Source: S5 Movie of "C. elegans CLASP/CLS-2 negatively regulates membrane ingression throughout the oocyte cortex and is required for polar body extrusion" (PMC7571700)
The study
The authors film live C. elegans oocytes during meiosis I, in controls and in mutants or RNAi knockdowns of spindle assembly genes (cls-2, klp-18, mei-1), to ask how the meiotic spindle relates to polar body extrusion. CLS-2 is a CLASP family protein; CLASPs promote microtubule stability.

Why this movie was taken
It is one of two example movies of membrane behaviour in cls-2(or1948) oocytes, a putative null mutant; controls were filmed the same way. A single oocyte is shown ex utero (worm cut open in buffer), by spinning disk confocal. mCherry::PH marks the plasma membrane (black, inverted display); GFP::H2B marks chromosomes (magenta). Five focal planes, 1 µm apart and covering most of the chromosomes, are combined (membrane sum projected, histone maximum projected). Images were acquired every 10 s; playback is 5 frames per second; 30 frames. No clock or scale bar is visible.

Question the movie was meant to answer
How do the plasma membrane, near the chromosomes and elsewhere around the oocyte, and the chromosomes behave over time during meiosis I in an oocyte lacking CLS-2?

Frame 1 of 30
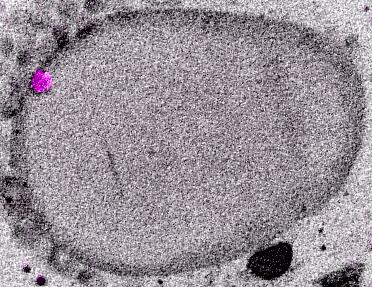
This is a C. elegans oocyte in meiosis I, preparing for a very lopsided division. It must discard half of its homologous chromosomes into a tiny polar body while keeping nearly all its cytoplasm. Normally a small acentrosomal spindle sits against the cortex and separates the homologs. In work on control oocytes, anaphase actomyosin contractility produces shallow furrows around much of the oocyte, while a contractile ring assembles over the spindle. The membrane ingresses past the outer chromosome set, and the ring constricts into a tube and pinches it off. CLS-2, which stabilises microtubules, is missing here, so the movie tests how chromosome separation, global furrowing and polar body extrusion fare when the spindle is compromised.

The oocyte has not visibly begun dividing. GFP::H2B marks one compact chromosome mass at one end of the cell, close against the plasma membrane, so cortical positioning has occurred without CLS-2. No separated sets are resolved. The mCherry::PH outline is mostly smooth, with no clear ingression beside the chromosomes; its breadth partly reflects summing planes through a curved surface. One faint, thin membrane line lies inside the outline, possibly a shallow surface fold. Probably this is before or around anaphase onset, but spindle microtubules are unlabelled, so the stage is inferred.

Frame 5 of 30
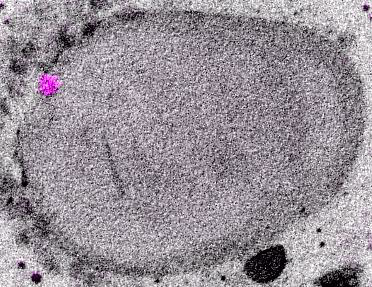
The chromosomes are moving slightly inward at the cortex, while the rest of the oocyte has not clearly begun to contract. Over about 40 s the GFP::H2B mass shifts inward by roughly a third of its own width, although the opposite end of the cell stays in place. It remains one compact, round cluster with no separated homolog sets. In control oocytes filmed the same way, two sets are already apart while the cortex is still smooth. Delayed anaphase, failed separation in a weakened spindle, or sets overlapping along the viewing axis could all explain the single mass; in other work, chromosomes in oocytes without CLS-2 failed to separate [PMC10569601].

The thin mCherry::PH line keeps the same place and angle in frames 1–3 and 5 and drops out in frame 4, when focus shifts, so it is probably a standing crease in the surface membrane rather than a new furrow. The membrane reaches the chromosomes on one side and becomes faint beyond them, where the outline bends slightly inward by frame 5. That may be a first local ingression, but no paired ingressions or polar body tube are visible.

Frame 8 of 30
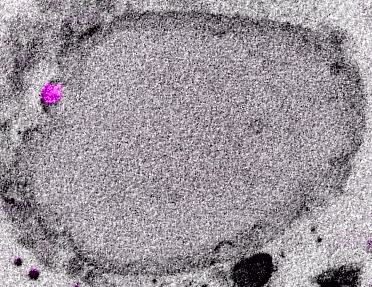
The oocyte's cortex now appears to be contracting at many sites, which fits anaphase-stage global furrowing beginning without CLS-2. In frame 8 the mCherry::PH membrane, fairly smooth in the similarly focused frame 6, buckles inward at several places far from the chromosomes, including a small curved fold on the flank and notches near the opposite end. Actomyosin contractility is the probable cause, though neither actin nor myosin is labelled here.

Next to the chromosomes, membrane signal gathers against one side of the GFP::H2B mass in frames 7 and 8, and a pale gap lies outside it. The chromosomes therefore probably sit at the base of a broad inward dip, rather than inside a polar body tube. They remain one compact mass, so no homolog separation is resolved.

The thin interior line is still in its original place in frame 7 and absent in frames 6 and 8 as focus alternates, so it remains a standing crease. The new folds are the first good evidence that the surface is contracting.

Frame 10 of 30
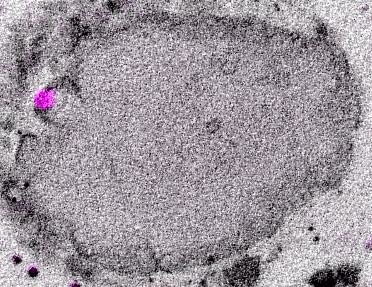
The oocyte now seems to be starting to shape a polar body around its chromosomes while its surface continues to contract. In frame 9 mCherry::PH membrane lines appear on both sides of the GFP::H2B mass, and in frame 10 both persist, extending from its flanks past it into the oocyte. They spread apart at first, and one already hooks inward at its deep end. The mass moves outward between them by about a quarter of its width. The chromosomes therefore sit at the tip of a small bud with furrows beside it, rising within the broader dip whose pale gap still lies outside. An actomyosin ring probably draws those furrows in, while cytoplasmic pressure from global contraction may push the bud outward.

The chromosomes remain one mass with no set resolved deeper in the cell, so ingression seems to proceed without visible homolog separation.

Far from the chromosomes, one flank flattens and becomes slightly concave across both steps, supporting continued global furrowing. The curved fold of frame 8 is gone, so it was either short-lived or has left focus.

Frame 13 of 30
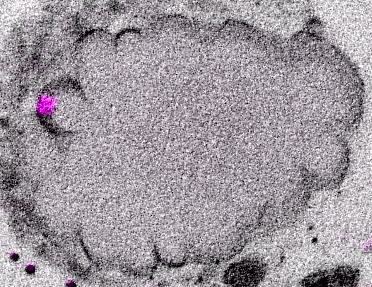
The oocyte's cortex is now contracting strongly while the furrows beside its chromosomes cup them from beneath. Within 30 s, folds on one flank sharpen first, then notches appear on the opposite flank. By frame 13 the mCherry::PH outline is scalloped, with bulges between furrows even at the end far from the chromosomes. The outline itself changes shape, so focus alone cannot explain this. Patchy actomyosin tension probably pulls in some sites while cytoplasmic pressure pushes out the surface between them. Global furrowing evidently does not need CLS-2.

From frame 11 the membranes flanking the chromosomes curve toward each other at their deep ends, enclosing a pocket of cytoplasm that remains open to the cell. The opening stays about one and a half chromosome-mass widths across and does not shrink by frame 13, so a neck-like shape has formed without visibly constricting. The GFP::H2B mass stays single at the pocket's outer tip and looks slightly smaller than before. In other work the most compact state marks the start of anaphase B [PMC10569601], so this oocyte is probably in anaphase although no second set is resolved.

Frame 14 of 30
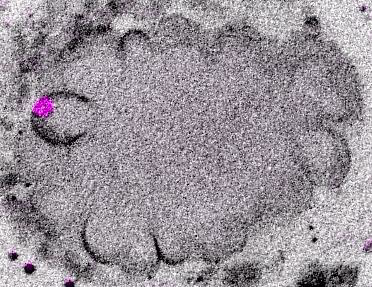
The oocyte continues to enclose a polar body-like pocket, with its membrane ingressing well past the chromosomes. In 10 s the mCherry::PH membrane on one side extends deeper and hooks inward, so the two sides now reach similar depths and the pocket is longer. Its mouth is not clearly narrower, so the probable actomyosin ring seems to be advancing into the cell more than constricting. Cytoplasm still connects pocket and oocyte.

The GFP::H2B mass shifts slightly outward, which fits cytoplasm being pushed into the bud. It remains single and sits off-centre at the tip, with no second set at the mouth or deeper. If the ring closed here, all the visible chromosomes would be on the polar body side, but closure has not happened.

The cortex keeps contracting elsewhere: a flank bulge becomes a rounder lobe between furrows, and the notch at the far end deepens. Softer stretches of outline probably reflect focus.

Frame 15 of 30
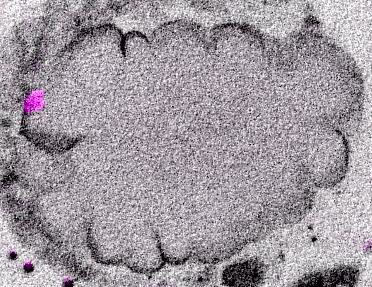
The oocyte pushes its chromosome-bearing pocket farther outward, and the furrow on one side of the pocket is lost. Within 10 s the GFP::H2B mass and the membrane beside it move outward, while the deep end of the remaining furrow stays almost in place. This fits cytoplasm flowing into the bud under pressure from the contracting cortex, with no new ingression on that side.

The mCherry::PH membrane on the other side disappears, leaving the pocket broadly open to the oocyte. Focus differs from frame 14 but closely matches frames 12 and 13, where both furrows were plain, so a focus shift alone does not explain the loss. The furrow has probably regressed, although the bud may also have rotated it out of the imaged planes. Either way, the two-sided pocket seen 10 s ago is not progressing to closure here.

The chromosomes remain one mass against the outer membrane, with no separated set resolved. Elsewhere, the flank furrows persist and one now appears as a sharp, deep cleft, so global contractility continues.

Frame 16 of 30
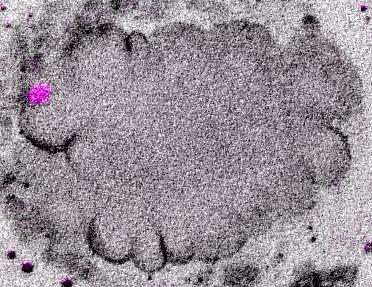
The furrow on one side of the chromosome-bearing bud persists, and the oocyte surface next to it is probably being drawn inward too. The blurred mCherry::PH band of frame 15 is now a sharp curve, with a thin branch from its deep end running toward the neighbouring flank lobe. The fork could be the furrow tip, where bud membrane meets the adjoining oocyte surface. Because focus sharpened here, the branch may have come into view rather than newly formed.

The opposite furrow is still not visible, so the bud remains broadly open to the oocyte in these planes. A second frame without it makes regression somewhat more likely, though tilt remains possible. The GFP::H2B mass moves slightly inward and away from the visible furrow, reversing the last outward shift, so the bud's contents are not being pushed steadily outward. It is still unseparated.

Cortical contraction continues elsewhere: the lower-flank lobes look rounder and the far-end lobe curls more tightly at one edge.

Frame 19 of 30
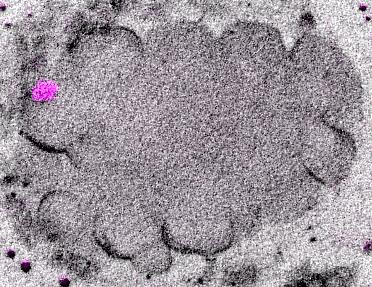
The oocyte is still contracting strongly all round, but the pocket around its chromosomes is not closing and may be relaxing. Across these 30 s the GFP::H2B mass drifts slowly inward, away from the remaining furrow, continuing the reversal seen in frame 16. The bud-side branch of that furrow reaches slightly deeper in frame 17, persists in 18, then largely fades in 19, while the branch toward the neighbouring surface remains. With the opposite furrow still unseen, regression of the ingression now looks more likely than continued narrowing. In other work on oocytes without CLS-2, a contractile ring often begins to assemble, distorts and collapses into a single prominent furrow [PMC10569601], and this one-sided furrow fits that course.

The chromosomes remain one unseparated mass, but since frame 14 it has become about a fifth longer without widening. A weak spindle may be stretching it, or the cluster may have turned.

Elsewhere, cortical furrows remodel rather than simply deepen. A small fold near the bud disappears as the surface there rounds into a broader lobe, while clefts farther along that flank sharpen by frame 19 and a lobe on the opposite flank rounds up. Actomyosin tension and cytoplasmic pressure are probably shifting between sites.

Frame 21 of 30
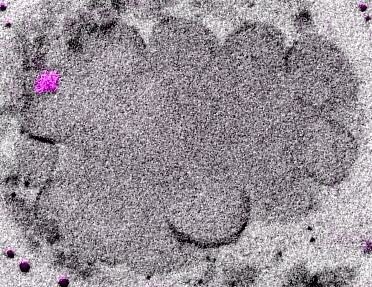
The furrow beside the chromosomes has lost its bud-side branch and no partner faces it, so the oocyte looks less likely to complete this polar body. The remaining mCherry::PH line straightens in frame 20 and is shorter in frame 21, its deep end closer to the oocyte surface. The interior darkens in both frames, so focus has shifted, and the neighbouring surface bulges into a small lobe at the furrow's tip. The shortening may therefore be a change of plane rather than regression. The GFP::H2B mass drifts farther from this furrow but stays near the cortex, still single; no opposing furrow is visible to close a neck.

Elsewhere, contraction is being redistributed. On the flank nearest that furrow, two lobes lose their dividing cleft by frame 20 and appear as one broad, smoother bulge, while the next lobe's membrane fades on that side and extends deeper on the other. The opposite flank keeps its clefts, and one narrows as adjacent lobes press together. Probably local actomyosin tension relaxes in some places and persists in others, letting cytoplasm flow between lobes.

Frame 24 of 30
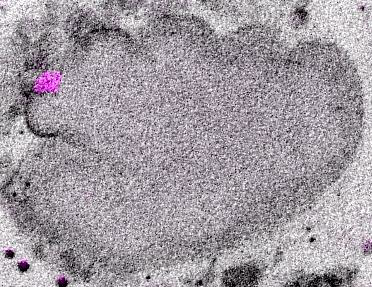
The oocyte's global contraction is now subsiding, probably because cortical actomyosin activity falls as anaphase ends. Over 30 s the two far-end lobes merge into one smooth, rounded surface, most of the change being done by frame 23. The strongly curved mCherry::PH membrane of the lower-flank lobe shortens, then disappears, and that flank becomes almost straight. On the opposite flank the clefts become shallower but remain. Focus is similar across frames 22 to 24, so the relaxation is real.

Beside the chromosomes, the furrow outlasts those folds. From frame 22 the membrane runs from the GFP::H2B mass around a rounded bulge into this furrow, with a faint line continuing deeper. Still, no opposing furrow closes a neck, and the bulge stays open to the oocyte. The chromosomes remain one mass near the cortex, so contraction is subsiding with neither homolog separation nor a polar body visible.

A faint, tiny histone spot appears in the cytoplasm near the furrow's deep end in frame 22 and moves away from the chromosomes by frame 24. It could be sperm DNA, which cytoplasmic streaming can carry long distances in fertilised C. elegans oocytes [PMC11288632], or a stray chromosome fragment.

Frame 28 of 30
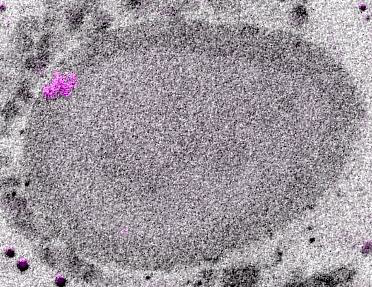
The oocyte has relaxed and its polar body attempt has collapsed, so the chromosomes remain in the egg. The furrow beside them, the last deep ingression, is almost gone by frame 25, 10 s after it was clear. The clefts on the opposite flank nearly vanish in the same step, and by frame 28 the whole oocyte is a smooth oval. This near-simultaneous loss suggests cortical actomyosin tension falls throughout the cell as anaphase ends, reopening a furrow that never sealed. The mCherry::PH membrane looks broader, but the outline itself is rounder.

The GFP::H2B mass moves inward and ends just inside the oocyte edge. It lengthens steadily through these frames, to about a fifth longer than in frame 24, and is visibly lobed from frame 27. Its chromosomes are probably loosening, although the cluster may also be turning, and no two sets separate. The faint histone spot keeps moving through the cytoplasm along the opposite flank, away from the chromosomes. A similar faint, moving spot is visible in a control oocyte, which favours sperm DNA carried by cytoplasmic flow over a lost chromosome of this mutant. Without CLS-2, this oocyte contracted vigorously yet neither visibly separated its homologs nor extruded a polar body.

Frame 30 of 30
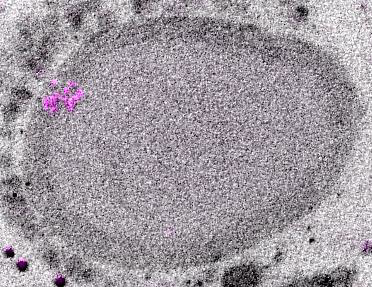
The chromosomes are now coming apart inside a relaxed oocyte, after the contraction that should have expelled half of them has ended. Over 20 s the GFP::H2B mass, already lobed, opens gaps in frame 29. By frame 30 it is two loose clumps, one slightly nearer the cortex, plus a few smaller spots. In other work, oocyte chromosomes first decondense at the end of meiosis I, before meiosis II, and those lacking CLS-2 never separate into two sets [PMC10569601], so dispersal as the meiosis I spindle disassembles is the likelier reading. A late, limited homolog separation is still possible because spindle microtubules are unlabelled. All the resolved pieces appear to remain on the oocyte side.

The faint histone spot in the cytoplasm continues along the opposite flank toward the far end, probably carried by cytoplasmic flow. Sperm DNA is a good candidate, but nothing here identifies it.

The mCherry::PH outline stays smooth, with no new furrow. Without CLS-2, this oocyte could contract globally and begin ingression beside its chromosomes, but it did not form a lasting polar body.

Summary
A C. elegans oocyte discards chromosomes by coupling a cortical spindle to a contractile ring, while actomyosin contraction shapes the rest of the surface. Without CLS-2, this oocyte still held its chromosomes at the cortex as one mass at 0 s. The mass moved slightly inward over the first minute, and cortical folds appeared by about 70 s. By 80 s membrane flanked the chromosomes on both sides, and by 100–130 s it cupped them in a pocket whose mouth stayed open without narrowing. Furrows scalloped the whole oocyte by 120–140 s, and its lobes kept merging and reshaping until about 200 s. One side of the pocket was lost at 140 s, leaving a single furrow, while the chromosome mass grew longer. Contraction subsided from about 200–230 s, the last deep furrow beside the chromosomes was almost gone by 240 s, and the oocyte was a smooth oval by 270 s. The chromosomes loosened from about 240 s and were in clumps by 290 s, inside the oocyte. Actomyosin tension probably drove these shape changes, but it was not labelled.

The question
The membrane furrows vigorously around the oocyte and ingresses beside the chromosomes, but these ingressions regress without leaving a lasting polar body. The chromosomes stay in one mass throughout contraction, then break into loose clumps after it ends. The movie answers the question clearly for global furrowing (frames 13–21) and its relaxation (24–28). It answers it partly for the chromosomes and polar body: the pocket (frames 10–14), loss of one side (15) and final retention (28–30) are visible, but rotation of the bud could hide a furrow, and overlapping homolog sets could look like one mass. In the two control movies two chromosome sets are already apart in the first frame, before furrowing, and the flanks furrow less. One mutant oocyte cannot show how typical this is; in other work ingressions in cls-2 mutants were longer on average, though not significantly more numerous, and polar body extrusion failed in about two thirds of oocytes [PMC10569601].

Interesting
1. Ingression beside the chromosomes became one-sided, with one furrow visible to 230 s and its partner unseen from 140 s. Focus alone does not explain the loss, because the partner was plain at the same focus at 110–120 s. Rings in cls-2 oocytes are reported to distort and collapse into a single furrow that regresses [PMC10569601], which fits. Confidence is moderate, since the bud may have rotated. Deeper, faster z-stacks with labelled myosin, anillin or septin would test this.

2. The furrow beside the chromosomes and the remaining flank clefts disappeared almost together, around 240 s. A cell-wide fall in contractility may set a deadline for ring closure. I am fairly sure of the shared timing, less so of the cause. A RhoA activity or myosin reporter, with contraction artificially prolonged, could test it.

3. The chromosomes loosened as the cortex relaxed and resolved into clumps within about 50 s of it, so both may follow the same exit from meiosis I even though no polar body formed. The dispersal is clear in frames 29–30; whether it reflects decondensation, spindle disassembly or late homolog separation is not. Labelled tubulin, a cohesin marker and longer filming into meiosis II would distinguish these.

